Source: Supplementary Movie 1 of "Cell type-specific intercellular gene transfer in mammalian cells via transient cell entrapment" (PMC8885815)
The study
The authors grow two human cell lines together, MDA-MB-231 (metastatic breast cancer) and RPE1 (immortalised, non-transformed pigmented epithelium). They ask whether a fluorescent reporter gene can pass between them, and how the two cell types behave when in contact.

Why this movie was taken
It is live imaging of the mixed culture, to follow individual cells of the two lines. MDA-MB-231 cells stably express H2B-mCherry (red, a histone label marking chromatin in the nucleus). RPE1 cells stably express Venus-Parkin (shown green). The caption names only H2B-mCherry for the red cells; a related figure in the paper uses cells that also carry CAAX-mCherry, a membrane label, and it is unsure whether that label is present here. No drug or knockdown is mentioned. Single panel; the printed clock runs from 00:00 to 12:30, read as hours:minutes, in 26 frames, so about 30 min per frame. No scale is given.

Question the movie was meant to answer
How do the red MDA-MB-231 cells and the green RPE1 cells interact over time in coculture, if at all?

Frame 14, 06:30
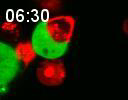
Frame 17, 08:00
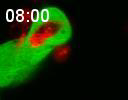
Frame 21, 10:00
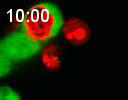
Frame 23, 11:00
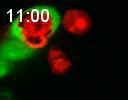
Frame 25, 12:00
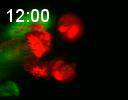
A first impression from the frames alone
Two RPE1 cells may enclose the cancer cell together, and their parting may let it out. The second RPE1 cell reaches the host just as enclosure finishes (07:00-08:00). At 08:00-08:30 a bright lobe of the cancer cell presses on the junction between them. A cleft reopens at 09:30, Venus thins on that side by 10:00, and the cell emerges there by 11:00. The pocket may have been closed partly by the second cell, making this a shared, junctional enclosure and not a true vacuole in one host. The timing is seen; the causal link is inference.

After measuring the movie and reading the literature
One host likely encloses; its wall thins
In the one event filmed, a second normal cell touches the host holding a cancer cell, but the host closes on the side away from that neighbour and the cancer cell later comes out where the host's own rim has thinned; whether the neighbour helps is untested.

What cannot be tested comes first. Both RPE1 cells carry the same colour, there is no z-stack, and the clock hides the northwest wall, so one event cannot prove who walls the pocket. Within those limits, the idea that two RPE1 cells jointly enclosed the cancer cell, and that their parting released it, is not supported.

Before any contact the host is already a crescent around the cancer cell. The second RPE1 cell arrives at 07:00 on the west, at the back of the crescent, while the mouth faces east. At 07:30 Venus is present all along the side facing the neighbour and absent at the eastern mouth. By 08:00 the mouth has closed in Venus continuous with the host. The neighbour did not close the mouth.

At 08:00-08:30 a cancer-cell lobe does press towards the contact, and there the two cells' Venus merges; that sector stays unassigned. At 09:30 a host rim bordered by dark medium runs along the east and southeast. A dip behind it at 110-120 degrees suggests that it continues between pocket and neighbour, but the dip is weak and a similar one occurs over a vacuole within the host.

The notch at 09:30 is on the east and is not the first contact reopening. The neighbour's tip withdraws about 6 px as the rim thins, which favours the first reader, but then stays put until 10:30 while the southeast wall goes on fading, from about 195 to 150, 100 and 80. The neighbour's brightness is steady over that time. The free rim narrows from 12.0 to 6.2 px between 08:30 and 09:30, though it measures 8.1 px at 10:00. The cancer cell then bulges out beside the neighbour's tip. I therefore prefer a single host whose own thinned wall opened (about 70%, 1 of 1 event). Why it thinned, and whether thinning caused the exit, is untested.

In Movie 2, one host with no RPE1 cell touching it appears to take in a cancer cell and release it about six hours later, and in one touching pair the cancer cell leaves from the pole away from the neighbour. Two other places show a cancer cell beside or between RPE1 cells. These were read by eye in five regions, with depth unproven. Movie 3 has no entrapment to test.

The source paper reports reversible entrapment and shows exit in Fig. 1g; its Fig. S4c outlines one host with two touching neighbours. Live release is also known from entosis. Nothing new is established here. The possible influence of neighbours on dwell time remains an open, low-probability idea.

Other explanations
(a) Shared, junctional enclosure, with parting causing release (first reader): ~10%. For: lobe towards the contact; no separate host wall at 130-160 deg in frame 18; exit borders the neighbour's tip; tip withdraws ~6 px at frames 19-20. Against: mouth on the opposite side; tip static in frames 20-22 while the wall goes on fading; the free wall facing medium is what thins; 1 host in Movie 2 without a neighbour.
(b) Neighbour contact pulls on a single host and hastens opening: ~10%. For: contact broadens and the host elongates at frames 16-17, then the rim thins. Against: no force or control data; not required in 1 Movie 2 host. Untestable here.
(c) The cell lies over, under or in a fold of the host, and 'escape' is partly a change of view or focus: ~8% as the main account, more as a contribution. For: single plane, dimming at frames 23-26. Against: the cavity sharply excludes Venus at 08:30-09:30 and neighbour brightness is steady to frame 22. Fig. 1f shows depth for a different cell.
(d) RPE1-RPE1 fusion: ~2%. Against: a notch separates them again at 09:30.

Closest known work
Nearest, opened: PMC8885815 (source). Same cells, transient entry and exit, one host outlined beside touching neighbours (Fig. S4c); differs in not discussing any role for the neighbour. Opened at passages only: PMC10907354, entosis review, 12-18% of internalised cells released alive in MCF7 and MCF10A cultures; PMC5624876, adherent A431/MCF7 entosis, outer cell encircles the inner with a flattened protrusion and release is tentatively tied to absent junctions; PMC4266671, uveal melanoma cells intercalate exclusively at endothelial junctions, a position between two cells but no enclosed pocket. Not opened (abstract opening only): PMC4221723, MDA-MB-231 with MDCK in 3D. Left as new: nothing established; only the untested idea that a neighbour affects closure or dwell time.

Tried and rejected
Repeated frames: mean frame differences are 7.5-21.8, none duplicated. Polar maximum Venus cannot separate host from neighbour; the first-peak and dip test separates them only weakly and also fires on a vacuole inside the host, so it is supporting evidence only. The polar measure does find the plainly open mouth at frames 13-16 (positive control). Row-wise tip position mixes in host rim above about row 48, so row 50 was used. Bleaching or gain change rejected up to frame 22 by the steady neighbour, not after. Searches for shared enclosure or third-cell-triggered release gave no match; absence in these searches is weak evidence. Host rotation was not measured.

